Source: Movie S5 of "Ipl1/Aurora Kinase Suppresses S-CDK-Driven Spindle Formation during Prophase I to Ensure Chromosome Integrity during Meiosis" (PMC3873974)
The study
The authors work with budding yeast (SK1 strain background) going through meiosis, and test what the Aurora kinase Ipl1 does to spindles and chromosomes during prophase I, using mutants, kinase depletion and live imaging.

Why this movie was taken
It is a close view of a single ndt80Δ ipl1-md cell. ndt80Δ arrests cells in meiotic prophase I (pachytene); ipl1-md is a meiotic depletion of Ipl1. Tub1-GFP marks tubulin (microtubules) and H2B-mCherry marks chromatin (the nuclear DNA). The panels are unlabelled; judging from the merge, upper left is H2B-mCherry in grey, upper right is Tub1-GFP in grey, and lower right is the merge (Tub1-GFP green, H2B-mCherry magenta); lower left is empty. Part of a neighbouring cell may show at the right edge of a panel. Live images are maximum intensity projections; cells were in a microfluidics chamber at 30°C. Scale bar 2 µm. 19 frames; the frame interval is not given and no clock is printed.

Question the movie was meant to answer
In one prophase I-arrested cell depleted of Ipl1, what do the tubulin structures and the nuclear DNA do over time, and is there any relation between the two?

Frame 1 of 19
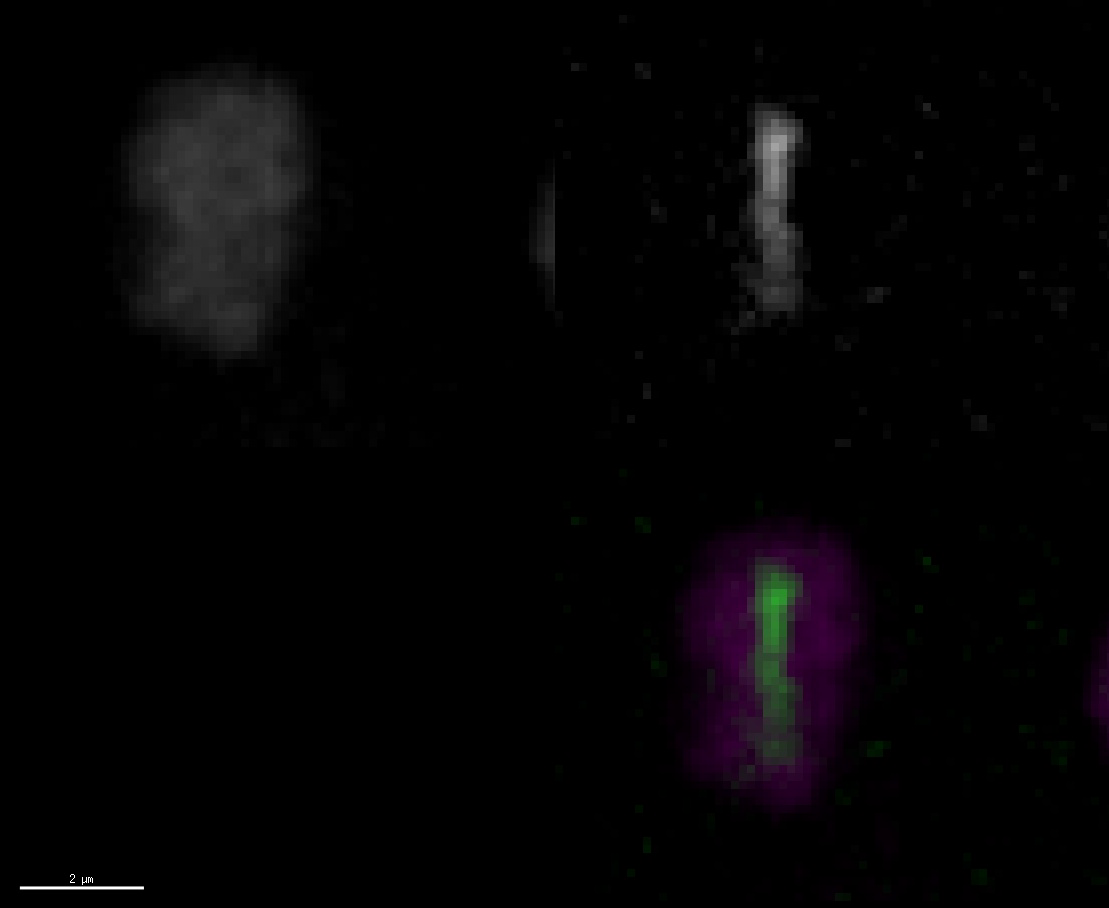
This yeast cell is held in meiotic prophase I: without Ndt80 it cannot switch on the genes for pachytene exit, including the M-phase cyclins that drive spindle assembly. Yeast nuclei stay enclosed throughout meiosis, and microtubules grow from spindle pole bodies embedded in the nuclear envelope, both into the nucleus and out into the cytoplasm. In a normal pachytene arrest, the duplicated pole bodies remain side by side and microtubules form only a small array, while homologous chromosomes stay synapsed. The experiment asks whether Ipl1 helps maintain that state, and whether microtubules and chromatin affect each other when it is depleted.

Here the cell already carries a substantial microtubule bundle: Tub1-GFP forms a slightly kinked bar about 3.4 µm long, brighter at one end, along the long axis of the nucleus. That resembles a spindle, which would be premature for prophase, but the pole bodies are unlabelled, so a long bundle from unseparated poles remains possible, and the projection cannot show whether it lies inside the nucleus. H2B-mCherry fills one undivided mass, about 4.7 by 3 µm, diffuse and slightly indented, so the chromosomes have not segregated. The shared axis hints that microtubules stretch the nucleus, but one frame cannot establish it.

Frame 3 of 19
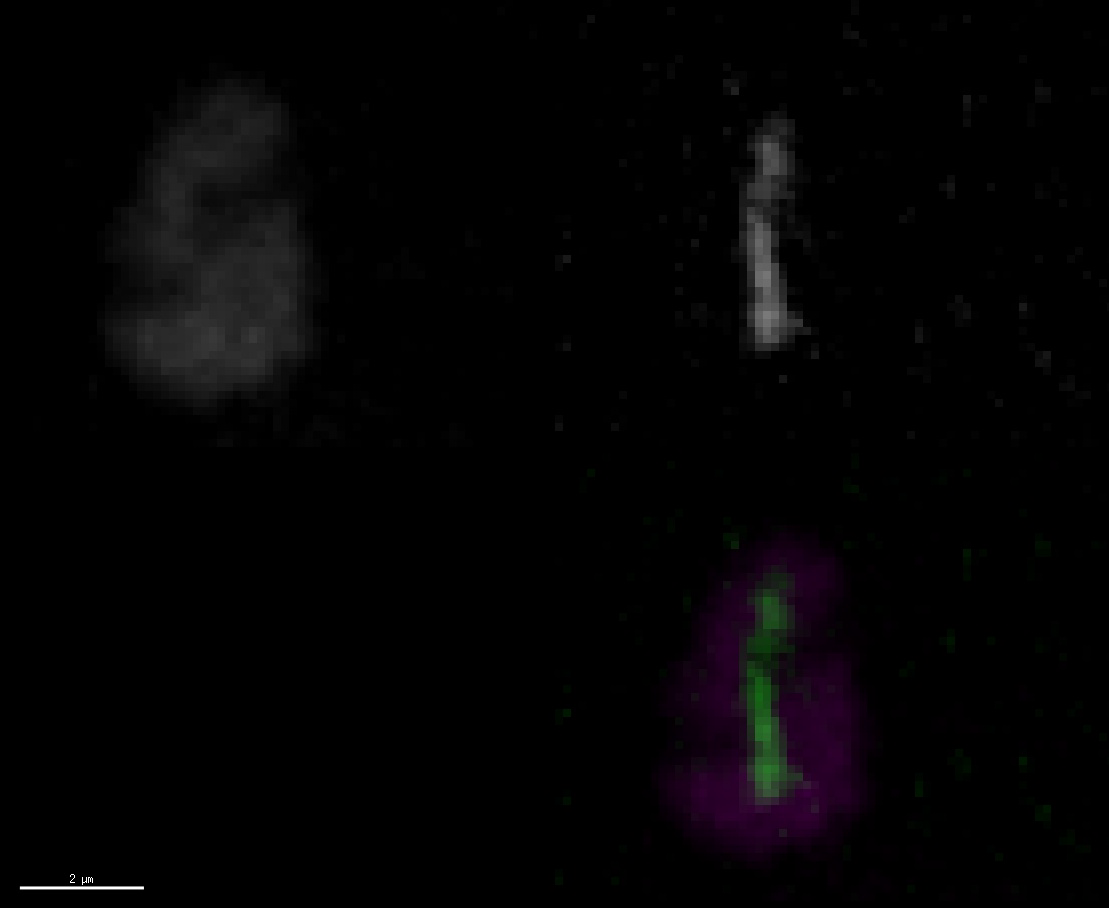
The microtubule bundle persists while the chromatin around it changes shape markedly. Tub1-GFP still runs as one bar along the nucleus, about 3.8 µm long against 3.4 µm before; with such faint ends that is at most slight lengthening. Tubulin is redistributing within it: the brighter end has switched to the opposite side, a dim stretch interrupts the bar, and a short spur leaves the bright end, perhaps a few microtubules splaying from a pole. This fits a dynamic, loosely organised array better than a steady, symmetric spindle.

H2B-mCherry goes from a nearly smooth oval to a folded, roughly S-shaped mass about 5.3 µm long, with a cleft opening first on one flank and then a deeper one on the other, ending near the bundle. The chromatin remains connected, so nothing has segregated. Microtubules pulling or pushing on chromosomes could produce this, but actin-driven telomere movements also deform pachytene nuclei, and an H2B-poor nucleolus rotating into view could look like a cleft. The bundle's small change alongside large chromatin remodelling leaves the link unproven.

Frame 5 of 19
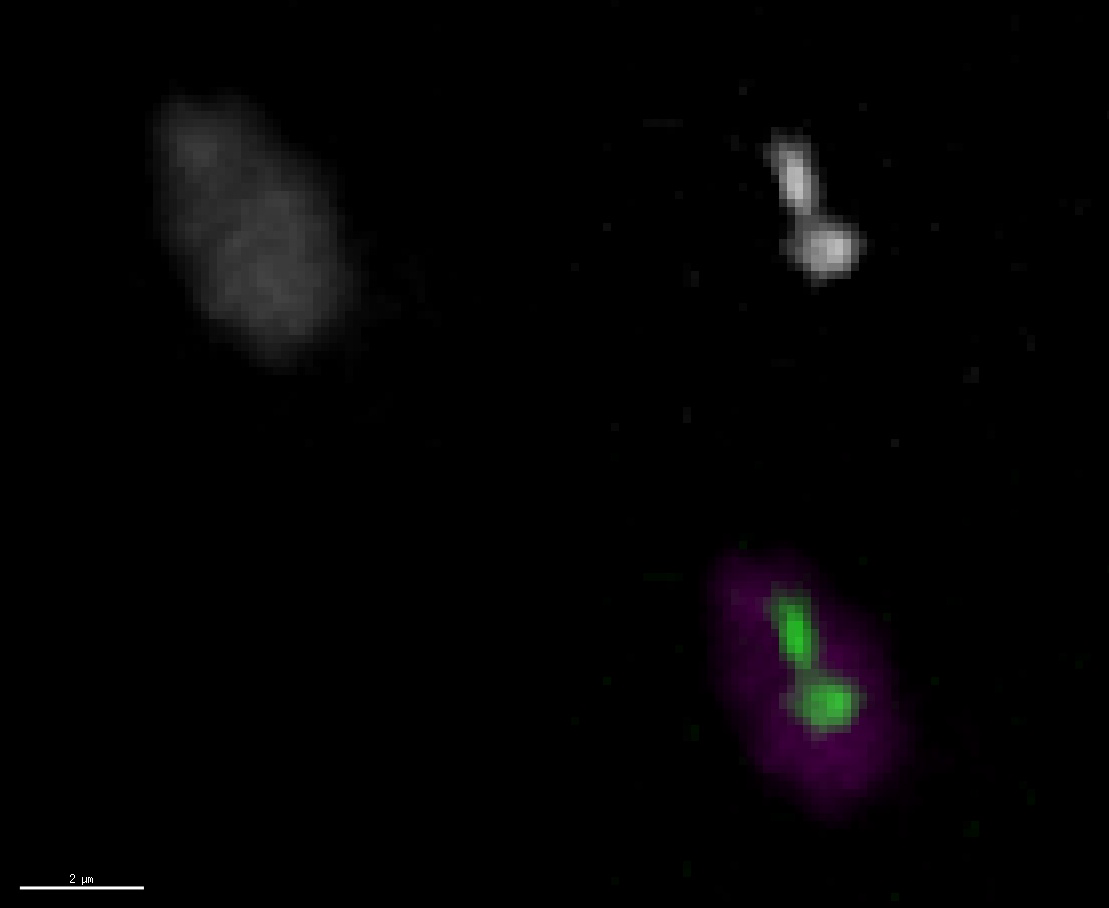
The microtubule array shortens abruptly and condenses. Its Tub1-GFP length first held at about 4 µm, with a bright focus at one end and a patchy, faint middle, then fell to about 2.6 µm in a single frame step. It is now a short rod joined to a rounder, broader cluster, both brighter than the earlier bar. Loss of weak bridging microtubules could have let two pole-based arrays draw together, an unstable spindle collapsing. Tilting toward the viewing axis would also shorten the bar and brighten it locally. Yet the tubulin signal summed over the whole array rises about 1.6-fold, which tilt adds little to in a maximum projection, so collapse, probably with some added polymer, is the better reading.

The chromatin changes in the same period: the deep folds shrink to one small H2B-poor gap, then close into a compact ovoid about 4.7 µm long, and its axis tilts the same way as the tubulin. That coincidence strengthens the case for coupling between microtubules and nuclear shape. But the narrow dimension does not widen as the long one shortens, so the nucleus could simply have tipped or turned with the array. The chromosomes remain in one mass, so shortening follows no segregation.

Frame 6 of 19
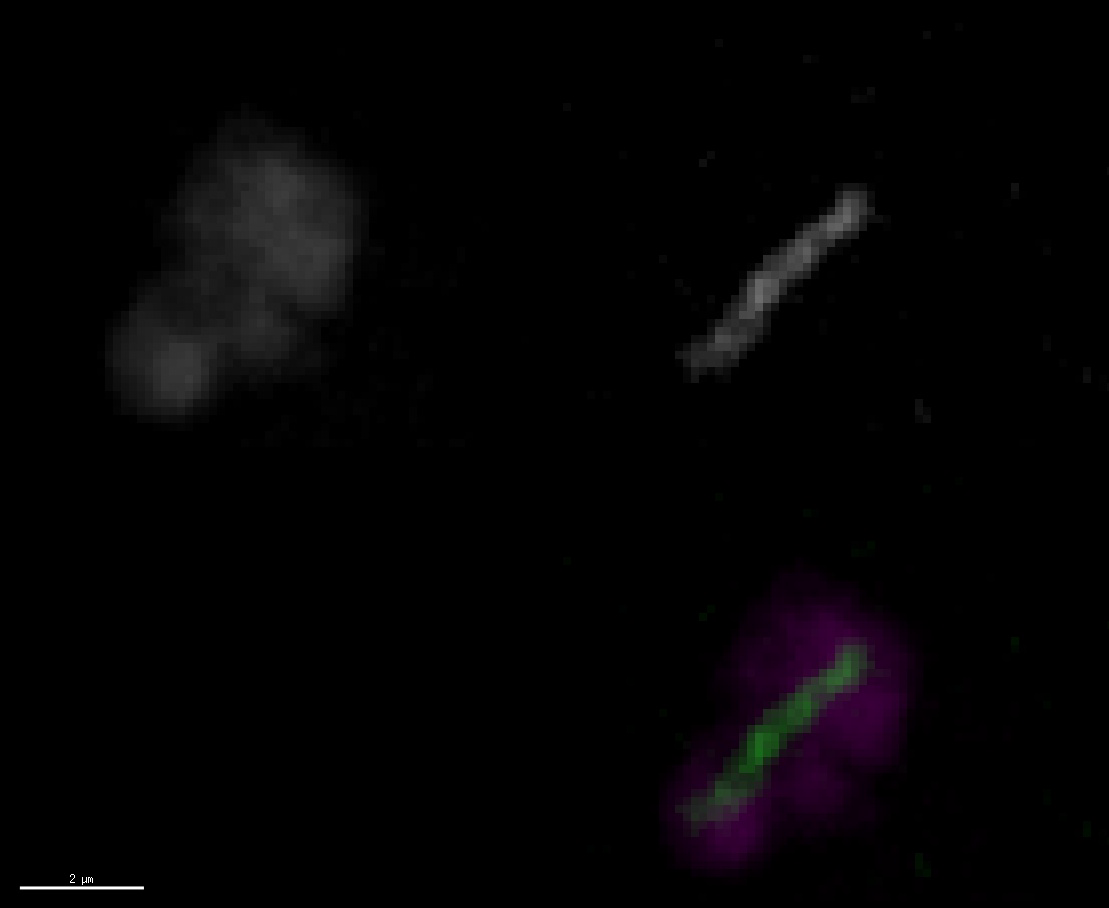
The microtubule array is long again within one frame step, so its shortening was reversible. Tub1-GFP now forms one continuous, slightly wavy bundle about 4 µm long, close to its length before the contraction. It is dimmer than the compact form by more than spreading the same tubulin would explain: the summed signal falls by about a third, so some microtubules were probably lost or are now too faint to show. Regrowth and sliding of overlapping microtubules could re-extend an unstable spindle. Quick recovery of the old length would also fit a bundle that had tilted toward the viewing axis and swung back, so tilt may still contribute.

The chromatin reorganises with it: the compact ovoid becomes a lopsided two-lobed mass about 5 µm long, notched on one flank and still connected. Its long axis swings in the same direction as the bundle, which turns roughly 70°, and one bundle end reaches into the smaller lobe. Rotation alone would not readily create the lobes, so microtubule forces probably deform the nucleus, though actin-driven chromosome movement remains possible.

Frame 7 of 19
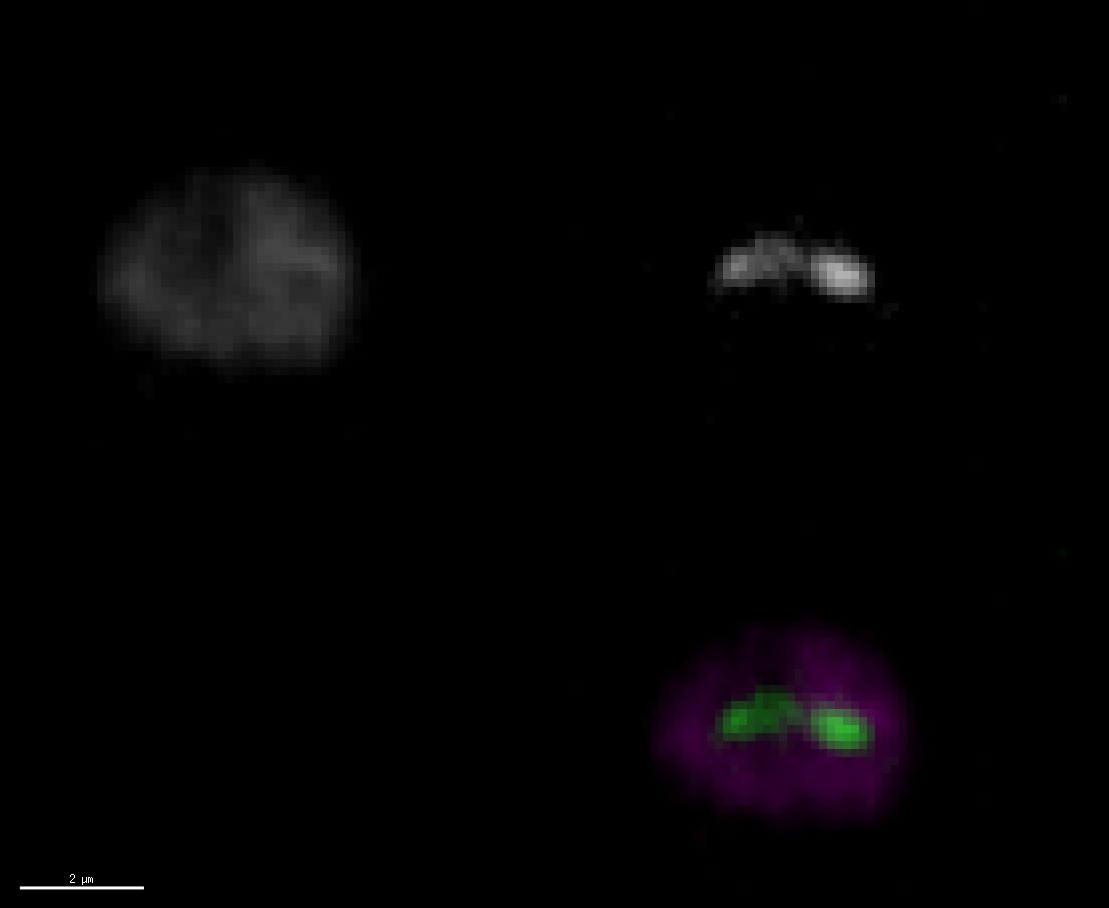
The microtubule array contracts a second time, and its form now favours real collapse over tilting. Tub1-GFP drops from about 4.1 to 2.5 µm in one frame step, leaving a bright, compact focus and a dimmer, bent segment joined by a faint gap. A nearly straight bundle swung toward the viewing axis should still project as a nearly straight bar, so the bend and gap suggest that its middle gave way, although the bundle just before was continuous and gave no sign of thinning. Probably two pole-based arrays lost much of their overlap and drew together, their microtubules shortening or bunching near the poles, though the poles remain unlabelled.

The chromatin relaxes with it: the two lobes merge into a rounded mass about 4 by 3 µm, with an H2B-poor area on one flank and no segregation. Long array with stretched chromatin, short array with compact chromatin has now recurred, as expected if microtubules stretch the nucleus and it recoils when they fail. Timing this coarse cannot show which moves first.

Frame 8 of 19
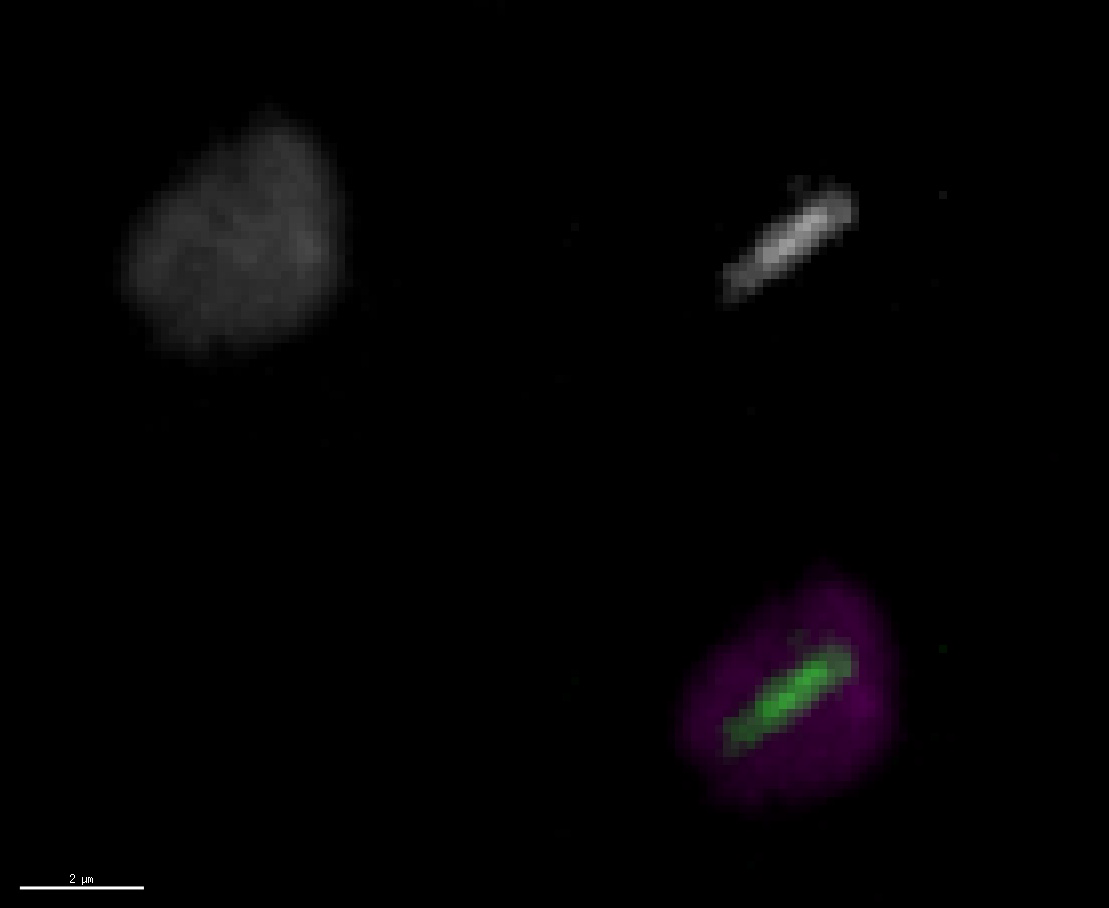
The microtubule array has rebuilt itself into one straight rod without growing longer. Tub1-GFP spans about 2.7 µm, against about 2.6 µm before, but the faint gap and bend are gone. Signal now peaks in the middle and fades toward both ends, where before it was concentrated at one end. Probably microtubules from the two arrays have overlapped again, and crosslinking has straightened the bundle. Straightness and length therefore vary separately: bridging can recover before extension does. A bent bundle seen from another angle could also look straight, though that would not easily move the brightest tubulin to the middle.

The chromatin stays in one compact mass about 4.2 by 3.5 µm, its H2B-poor area no longer visible, so short array with compact chromatin still holds. The bundle has turned roughly 40°, and the chromatin bulges into a blunt corner on the same general side. That corner extends over 1 µm beyond the bundle's tip and off its axis, so direct pushing by the visible bundle is not a sufficient explanation; actin-driven movement or nuclear rotation could contribute.

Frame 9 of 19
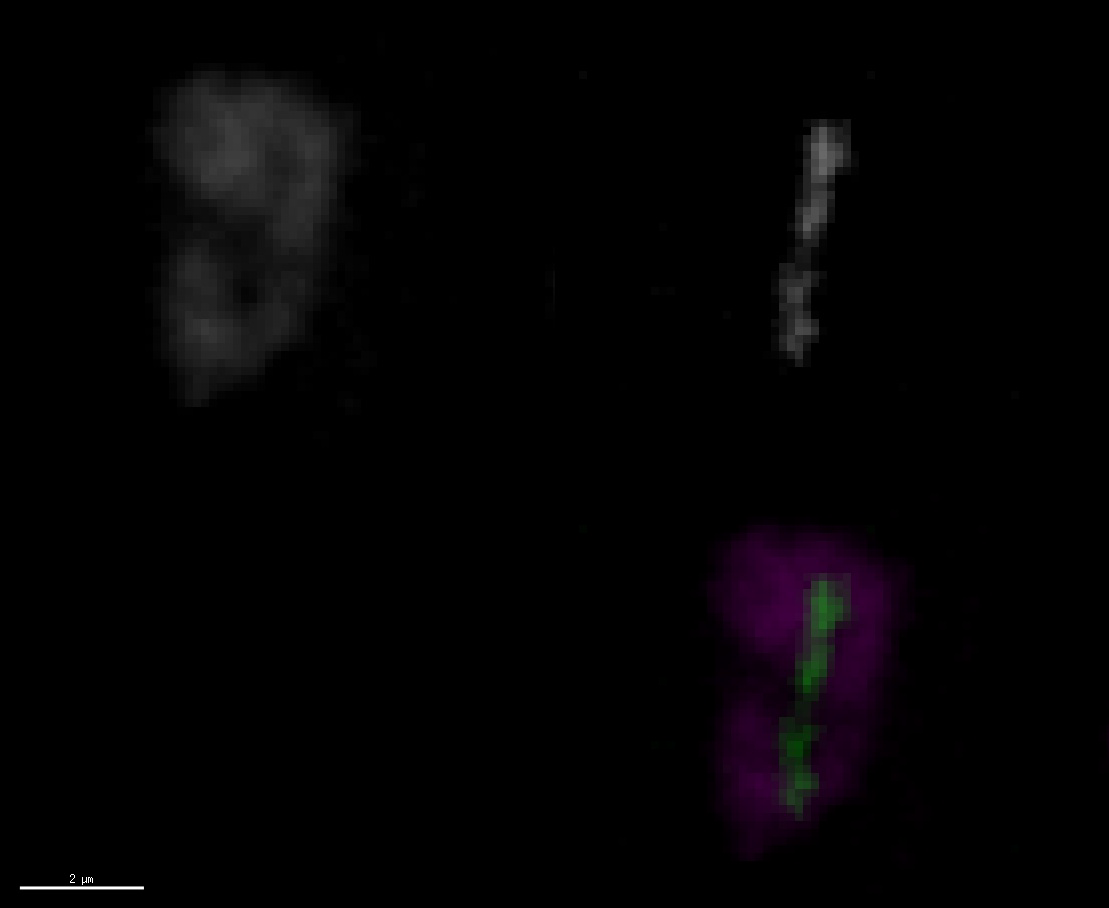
The microtubule array re-extends after bridging was restored, again within one frame step. Tub1-GFP lengthens from about 2.7 to 4.0 µm, and its single central peak becomes two dimmer, patchy segments joined by a very faint middle. A bar merely tilting back into view should stay brightest at its centre, so the two halves probably slid apart, perhaps driven by plus-end-directed kinesin-5 motors, leaving few overlapping microtubules between them. A patchy, faint middle also came before the first collapse, so this extension may be fragile; but the second collapse followed a continuous bundle, so a thin middle is not required.

The chromatin stretches too, from a compact mass to one about 5.5 by 3 µm with two connected lobes, its long axis now close to that of the bundle, which has turned roughly 45°. This further supports coupling between array length and nuclear shape. A flank cleft and a small H2B-poor hole lie beside and beneath the bundle, so microtubules may displace chromatin locally, but the nucleolus or actin-driven movement could also explain them. The chromatin remains unsegregated.

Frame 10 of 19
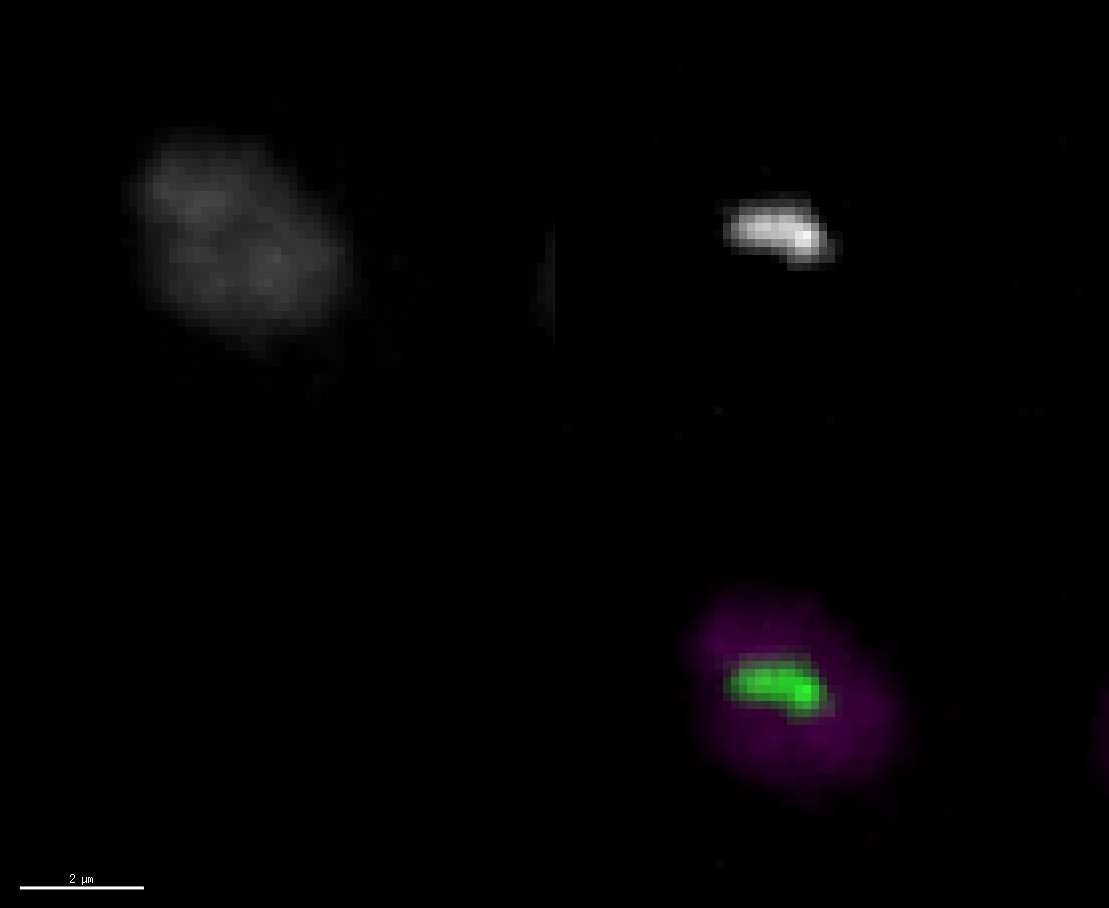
The microtubule array contracts for a third time, and further than before: Tub1-GFP falls from about 4.0 to 1.8 µm in one frame step, becoming a thick, bright, slightly bent rod with one brightest end. The preceding state had a very faint middle, so the few microtubules bridging the two halves probably lost their hold, letting the arrays draw together and overlap or bunch. The tubulin signal summed over the array does not fall but rises about 1.8-fold, so the array did not simply depolymerise; probably microtubules were also gained, or strands too faint to show were gathered into the bundle. Tilting would brighten the rod locally but add little to that total in a maximum projection, so it is unlikely to be the whole cause, although the rod lacks the gap that argued against tilting at frame 7.

The chromatin again compacts with the array, from about 5.5 to 4 µm long, and its cleft and hole close without segregation. Their loss as the bundle shortens fits local displacement by microtubules, though a rotated nucleolus remains possible. The narrow dimension does not widen, so the nucleus may also have tipped. The bundle turned roughly 80°, the chromatin axis only about 50°, so rigid rotation within the image plane cannot explain both; coupling looks real but loose.

